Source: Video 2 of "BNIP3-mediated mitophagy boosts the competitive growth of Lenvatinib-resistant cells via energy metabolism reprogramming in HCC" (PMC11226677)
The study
The authors grow human hepatocellular carcinoma cells in increasing doses of the drug lenvatinib for six months to derive a resistant line (Huh7R) from Huh7, then culture resistant and parental cells alone or together to compare their growth and metabolism.

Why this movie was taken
It is one of a set of four that characterises the cell lines: Huh7 and Huh7R, each without and with lenvatinib. This one shows parental Huh7 cells, never selected for resistance, cultured alone with 20 µM lenvatinib. It is a single greyscale transmitted-light view with no fluorescent marker, from a high content imaging system with a 10X objective. Filming covers 48 h; the methods give one image every 30 min for the time-lapse experiments, though the file holds more frames than that implies. No clock, label or scale bar is visible in the first and last frames.

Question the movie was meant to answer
How do the number, shape and behaviour of parental Huh7 cells change, if at all, over two days in lenvatinib?

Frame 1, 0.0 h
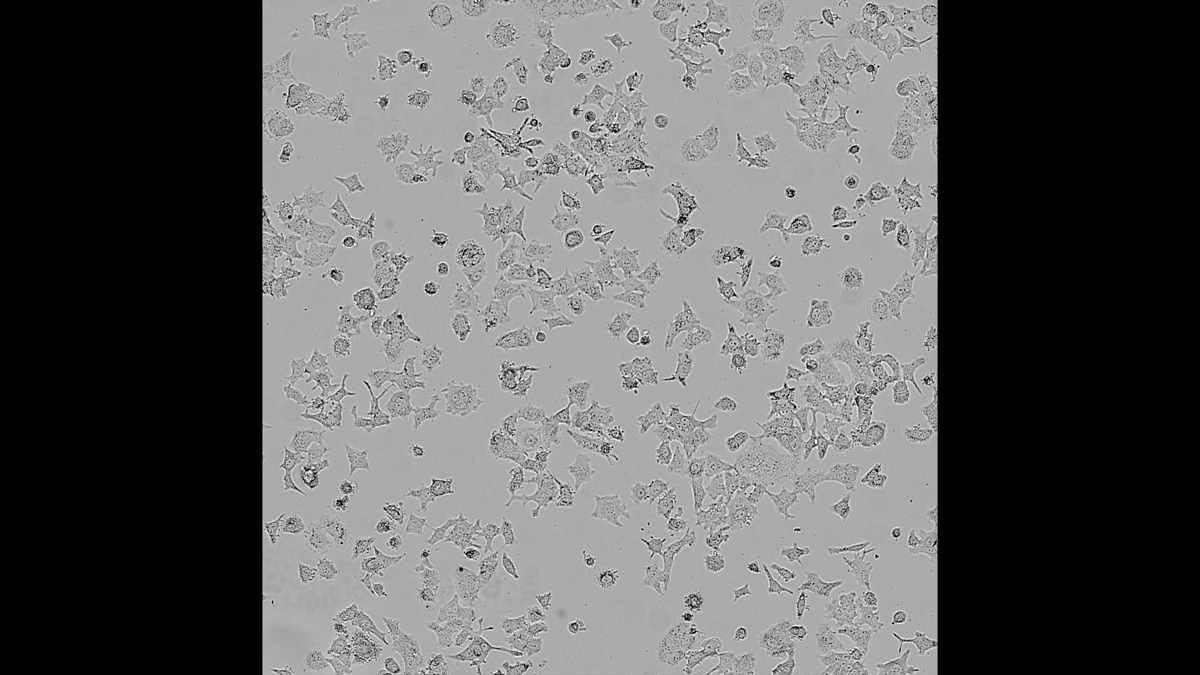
These are Huh7 cells, a human hepatocellular carcinoma line of epithelial origin that grips the dish through integrin adhesions, joins neighbours into flat islands and normally divides until it covers the surface. From other work, Huh7 growth depends partly on an autocrine loop in which secreted FGF19 activates FGFR4 and its co-receptor β-Klotho, driving ERK signalling and proliferation. Lenvatinib blocks FGFR1-4, along with VEGFR1-3, PDGFRα, KIT and RET. No endothelium is present, so any effect here must fall on the tumour cells directly, and 20 µM is high enough that off-target effects are possible. The test is whether unselected cells stop dividing, change shape, detach or die.

At the start the population is well attached but sparse. Most cells are spread and polygonal, with visible nuclei and granular cytoplasm, and they form small islands separated by open substrate, so space is not limiting growth. Many have pointed corners and short spikes, probably protrusions or retraction fibres at adhesion sites. Scattered round, compact cells could be dividing, incompletely spread or dying; one unlabelled frame cannot separate these. Some darker, shrunken, irregular cells suggest stress already exists, which cannot yet be attributed to the drug.

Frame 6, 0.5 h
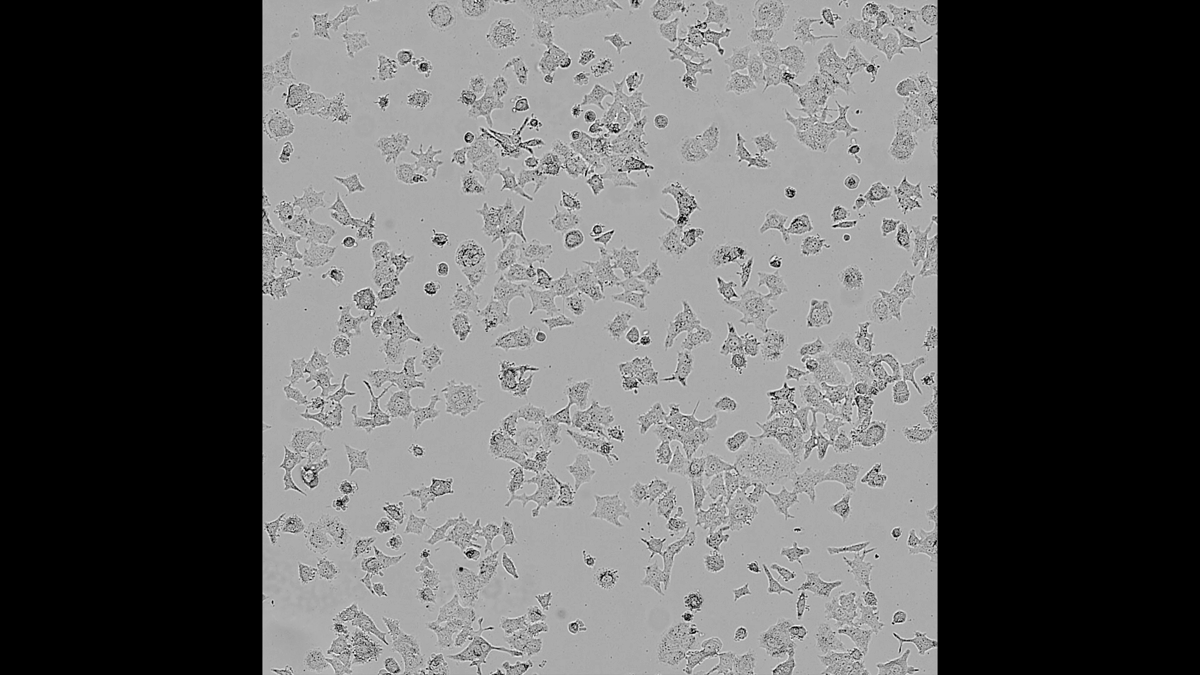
The Huh7 cells show no visible change over this half hour: each spread cell keeps its outline and spikes, the islands keep their contacts, and the round cells neither divide, flatten nor detach. This stillness should not be read as drug-induced paralysis. Living epithelial cells usually shift their edges and granules at least slightly within 30 minutes, yet here even the fine cytoplasmic granules stay in place, so these frames are probably repeats of a single exposure, consistent with one real image every 30 min.

The interval therefore says nothing yet about motility or lenvatinib's effect. From other work, receptor kinase inhibitors can lower ERK signalling within minutes to an hour, but the consequences for cell number, through cell-cycle arrest or death, usually take many hours to appear. The round and shrunken cells remain unresolved, because separating mitosis from dying needs a later image.

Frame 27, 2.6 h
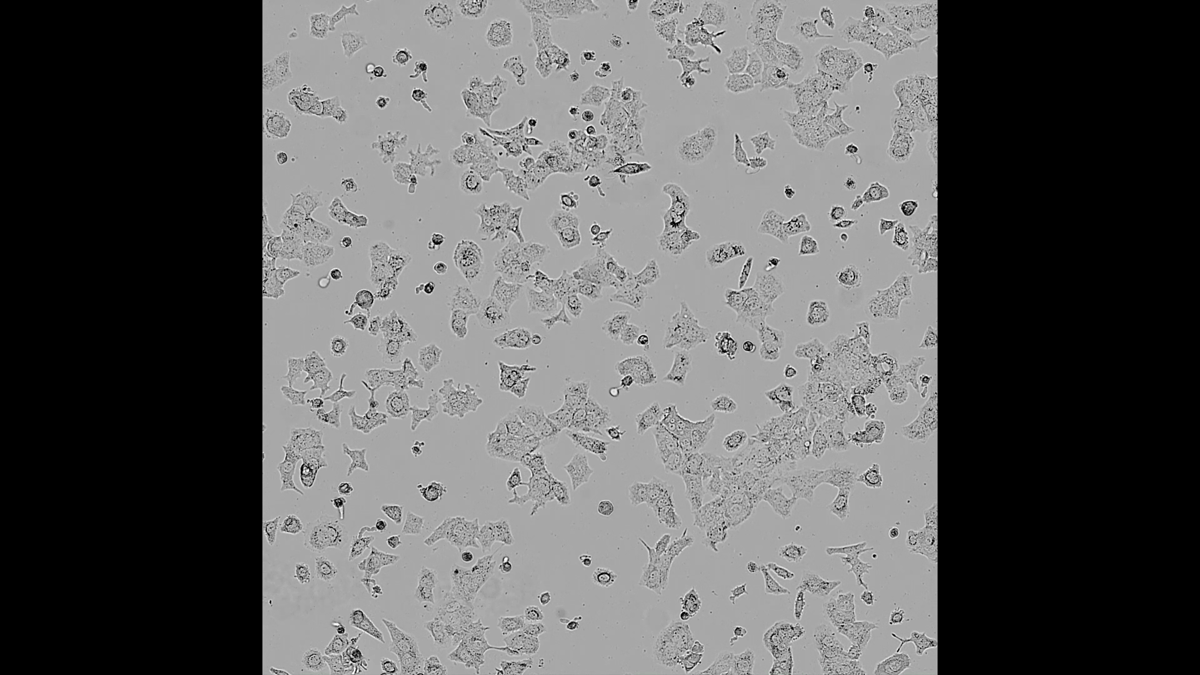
Most Huh7 islands become smoother-edged and tighten their contacts while many single cells draw themselves in, so lenvatinib has not stopped actin-driven movement. Gaps inside the larger islands close as neighbours extend thin margins, mostly within the first hour or so, but the cells' total footprint falls from about 52% to 47% of the dish by 1.3 h and then holds. Spikes are therefore being retracted as much as gaps are being filled. The initial spikes were probably retraction fibres or protrusions left by handling, cooling or medium change when drug was added; untreated Huh7 cells, filmed in the same set, also shrink slightly in this period, which argues against a purely drug-driven contraction.

A minority follow another course: small, dark, rounded cells push out large clear blebs, some of which lengthen, change direction or retract between images. Such blebs form where pressure lifts membrane off the actin cortex. Since these cells round up and bleb without visibly splitting into daughters, stress or early death is more likely than mitosis, but reversible blebbing does not prove death. At this early stage, handling damage remains as plausible a cause as lenvatinib.

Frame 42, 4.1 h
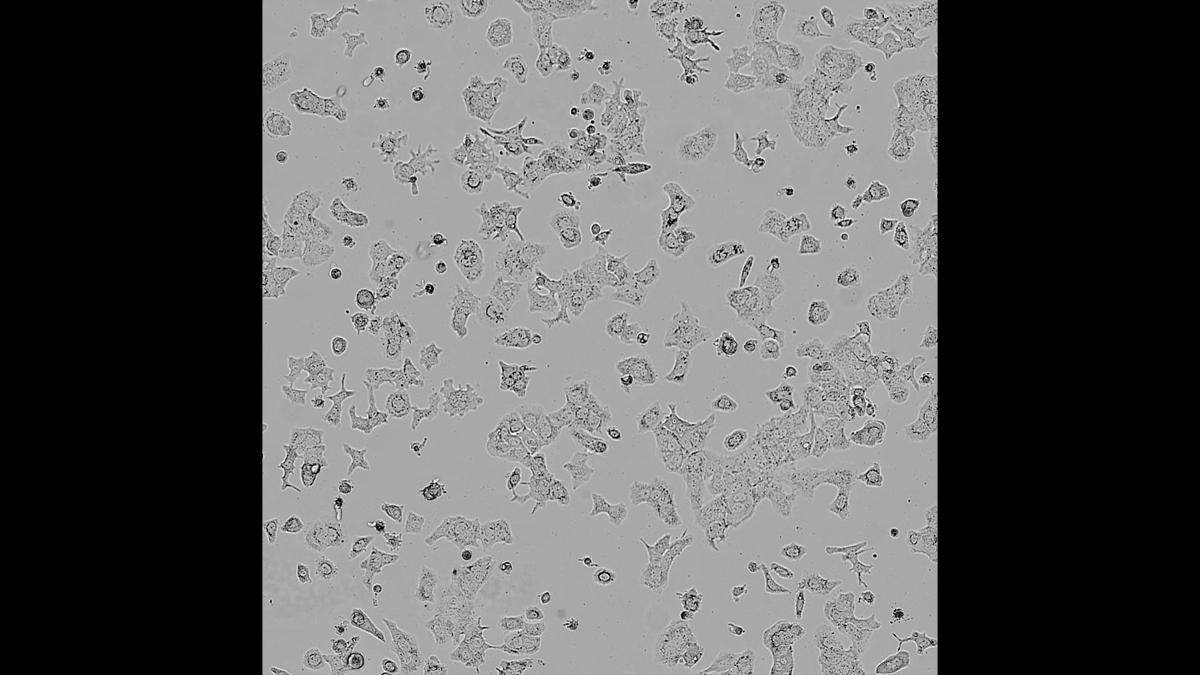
The Huh7 cells have moved from general spreading to local remodelling: some islands fill out while isolated cells pull their edges inward. One island near the upper part of the field closes its concave margin, whereas a few lone polygonal cells become star-shaped again and a clear gap persists or widens within a central chain. Adhesion and actomyosin tension are therefore still turning over under lenvatinib, but the earlier smoothing was not a one-way recovery for every cell.

The round cells are clearly a mixed group. One flattens into a pointed, spread cell between successive images without visibly giving two daughters, so it was viable and probably just loosely attached. A spiny dark cell in the lower left does the opposite, becoming compact and smooth; that could be mitotic rounding or stress. Small blebbing cells keep extending and retracting membrane in place, so many persist in this state for over an hour rather than disintegrating. Neither widespread death nor clear population growth is visible yet.

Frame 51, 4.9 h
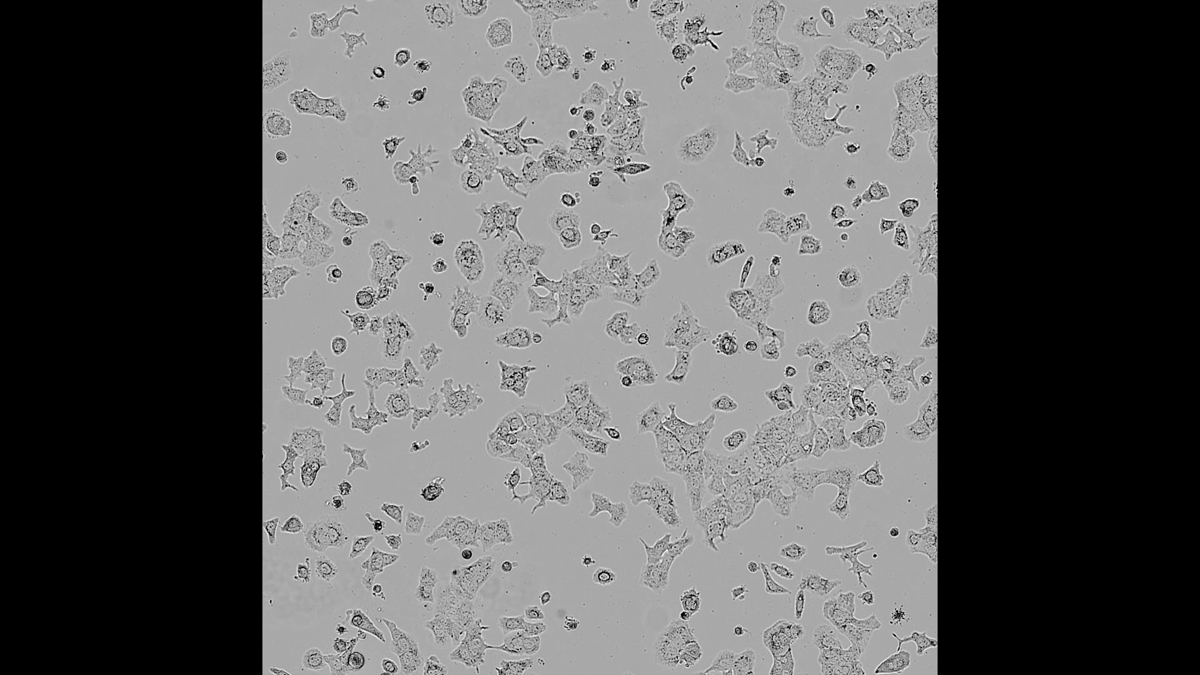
Contraction now dominates in a subset of single Huh7 cells, while the islands hold their contacts and barely change. A many-spiked cell in the upper left collapses into a small dark body, and a star-shaped cell under the dark cluster near the top draws in its arms and rounds up. Both changes happen between two successive images, so within about half an hour, which fits actomyosin contraction with loss of adhesion. Neither cell visibly yields two daughters, so stress is as likely as mitotic entry.

Membrane activity in the compact cells is still reversible. Several in the upper left lose their large pale blebs, probably by rebuilding actin cortex beneath them and retracting them, although a bleb could also be shed. Others that were smooth begin to bleb, and one at lower right grows short spikes all round. This turnover suggests living but stressed cells. Without an untreated comparison it cannot be credited to lenvatinib, and cell number has not clearly changed.

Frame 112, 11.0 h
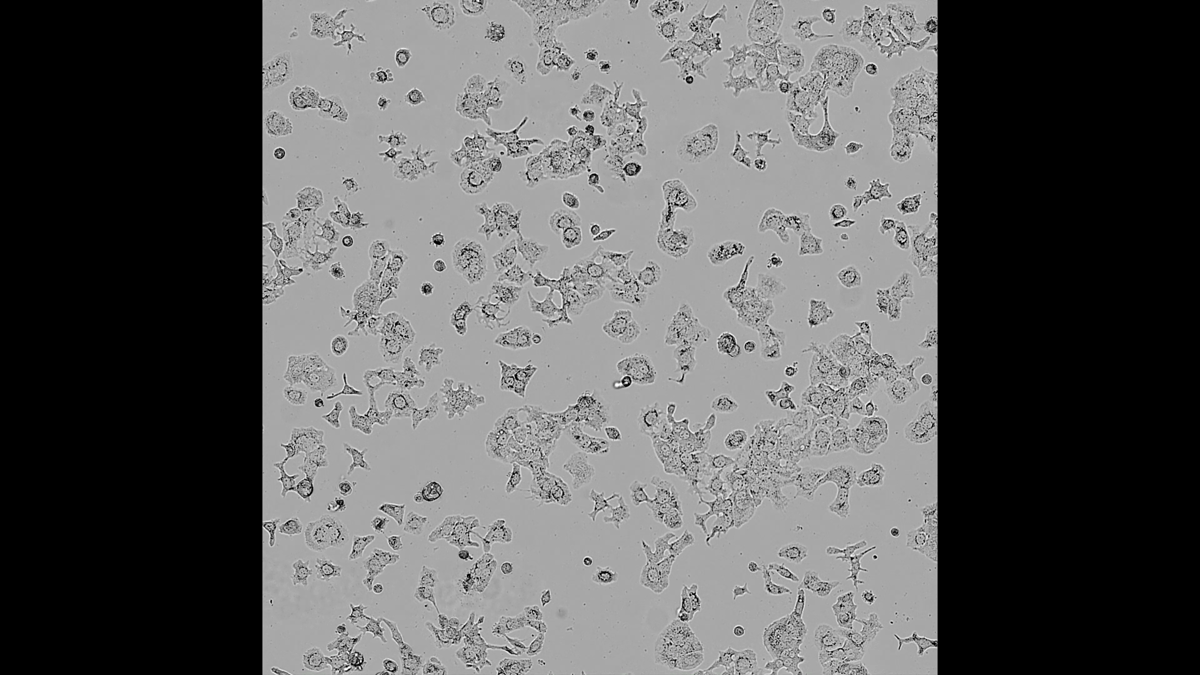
Some Huh7 cells divide under lenvatinib, so the drug has not blocked mitosis in these first hours. The two upper cells that drew in and rounded at about 4.9 h were in mitosis: the one under the dark cluster shows two bodies at 5.7 h, the other splits by 6.7 h, and both pairs respread by 7.7 h.

Contraction meanwhile spreads into many islands. Sheets in the left and lower-left parts of the field open gaps and become networks of star-shaped cells joined by thin arms, and at upper right a notch becomes a wide hole held open by a stretched, curved rim below it, most clearly after 9 h. Neighbours probably remain tethered while actomyosin tension outpaces adhesion to the dish. Untreated Huh7 cells also become star-shaped over these hours, so the drug need not be the cause. Total covered area hardly changes, from about 47% to 48%.

Single cells still diverge. A spindle cell beside the central upper cluster shortens and is round by 11 h, while the dark spiny cluster near the top spreads, so darkness did not mean death. One large, blebbing cell smooths by 10 h, then bulges again. A few compact cells disappear from their positions, probably through detachment; there is no mass death.

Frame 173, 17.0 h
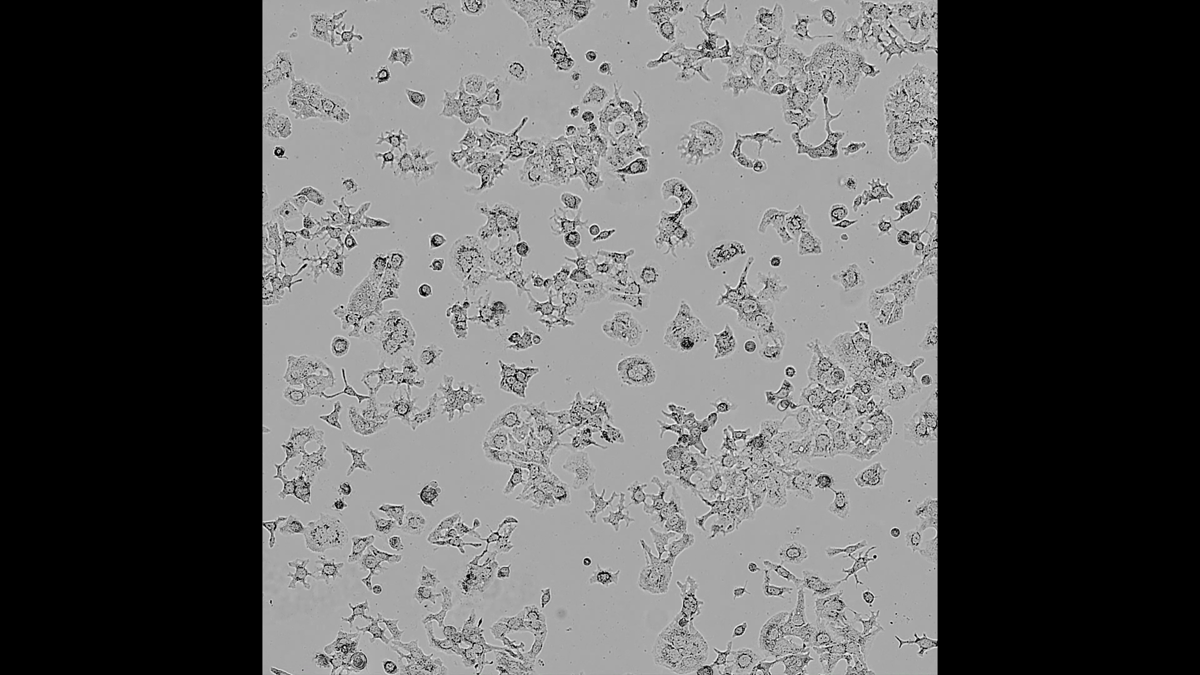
Huh7 cells keep dividing under lenvatinib while their islands go on contracting. A round cell at upper left pinches into two at 14.6 h and both daughters respread by 16.6 h; a cell in the central chain rounds at 12.7 h and is two by 13.7 h; a lone oval cell left of centre draws in at 14.2 h, trailing fine retraction fibres, and is two bodies half an hour later. Short rounding, pairing and paired respreading is mitosis and cytokinesis, so rounding is not simply stress.

Contraction tears some islands into arms and gaps. The left part of the large lower-right island pulls back into a dark, star-shaped cluster by about 14-16 h. The rim under the upper-right hole thins to a strand-tethered arc, and a smooth oval cell near the top centre retracts along part of its edge, leaving radial spikes where adhesions probably hold against actomyosin pull.

A small central cell blebs on and off until 16 h and is gone by 17 h, most likely detached, whereas the large blebbing cell to its right becomes spiny and stays attached. Covered area creeps up from about 48% to 51%, against about 47% to 55% in untreated Huh7. That fits slowed rather than stopped growth, though area is not cell number.

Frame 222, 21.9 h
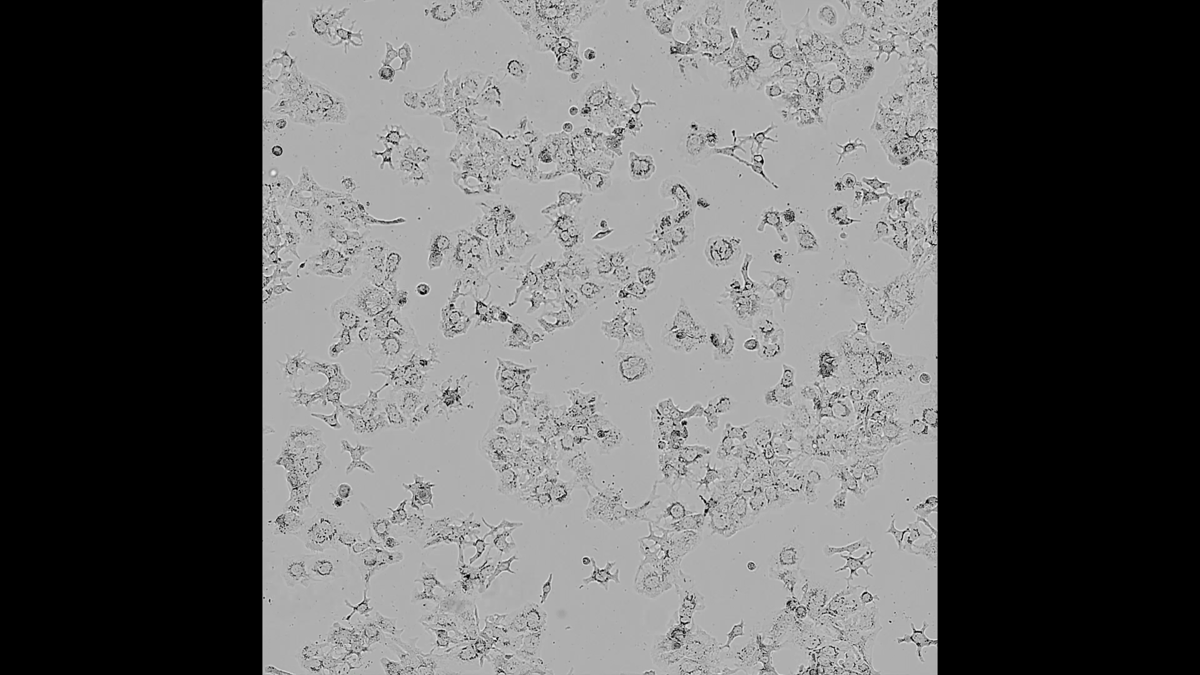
The Huh7 islands keep contracting and some cells still divide until 21.6 h; the recording then almost certainly skips several hours. The strand-tethered rim at upper right is intact at 18.6 h, recoils into a dark spiny body by 19.1-19.6 h and is gone by 20.3 h, fitting a snap under actomyosin tension followed by detachment. An oval cell near the centre shrinks to a small dark body by 21.1 h. Three rounded cells complete division: one of a pair near the centre by 17.6 h, one near the right edge by 18.6 h and one in the central lower island by 21.6 h.

Between 21.6 and 21.9 h, in one step, star-shaped networks appear as flatter, paler sheets, many gaps are closed and cells are rearranged. Their outlines overlap only as much as outlines normally do about 8-12 h apart. The untreated movie and both resistant-line movies break at the same point, and in one a crystal resting in the dish also shifts. The plate was therefore probably handled and time lost, and focus or contrast changed too. The flattening is real in outline but could have happened slowly, and it is not a drug response. Covered area is almost unchanged at about 53% across the gap, whereas it jumps from about 60% to 71% in untreated Huh7, as expected if those cells kept multiplying meanwhile.

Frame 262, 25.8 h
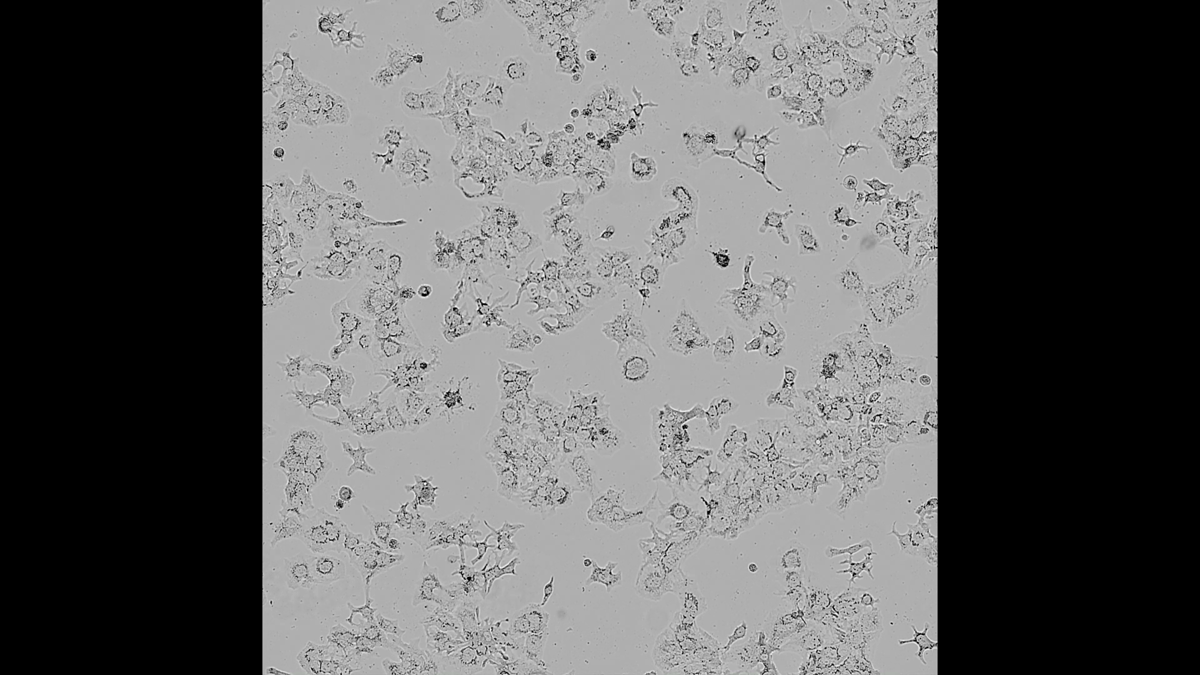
The Huh7 islands keep the flat, joined form they had after the break in recording, with few outline changes over four hours under lenvatinib, while losses fall on single and compact cells. A broad round cell right of centre holds its shape until 23.9 h, then collapses by 24.5 h into a dark, spiny body that stays compact to 25.8 h. Such abrupt collapse fits actomyosin contraction with loss of adhesion, probably early death, since no daughters appear; earlier respreading cells show that darkness alone is not proof.

Several compact cells complete detachment: the dark cell beside the triangular central cell is gone by 23.2 h, and the one attached to a star-shaped neighbour farther right by 25.1 h. Blurred bodies that shift between images are probably loosened cells floating above the focal plane.

Rounding also ends in respreading. At the left end of an island left of centre, a cell is compact and dark from about 24 h and flattens at 25.8 h; this may be exit from mitosis, but two daughters are not clearly resolved. Slow attrition with little visible replacement fits stalled growth: covered area stays near 53% here, while it rises beyond 70% in untreated Huh7.

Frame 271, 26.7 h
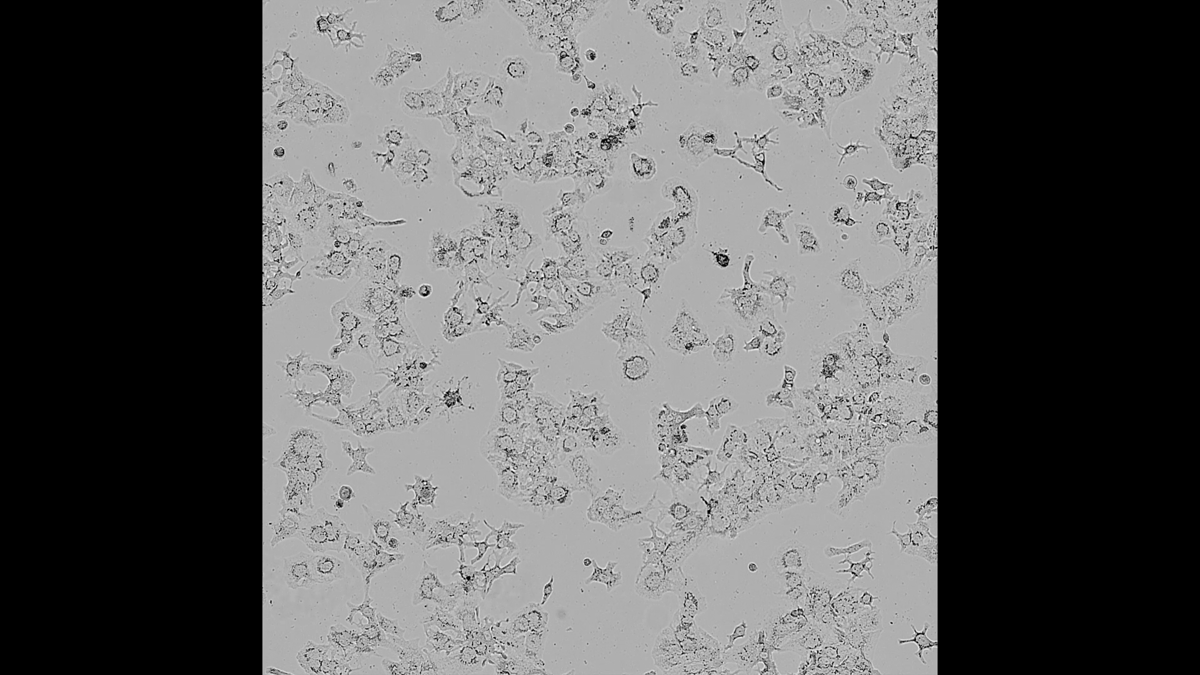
The Huh7 islands hold their spread shapes and contacts, so adhesion and actomyosin tension stay roughly balanced under lenvatinib after the earlier respreading. The population seems to change only once, between 26.1 and 26.3 h, so this interval probably holds one new exposure and supports little about rates.

The visible activity is in single and compact cells. The cell that collapsed right of centre stays attached, dark and compact, with fewer long spikes and a rougher, knobbly rim. It does not respread or split into daughters, which makes early death somewhat more likely without proving it. A small compact cell near the centre gains a rounded lobe, more like a bleb than a daughter because the lobes are unequal, and a squarish cell below the upper central cluster draws in slightly.

The blurred bodies at upper right are gone, as expected if they were loose cells drifting in the medium. No division is traceable, and cell number has not clearly changed.

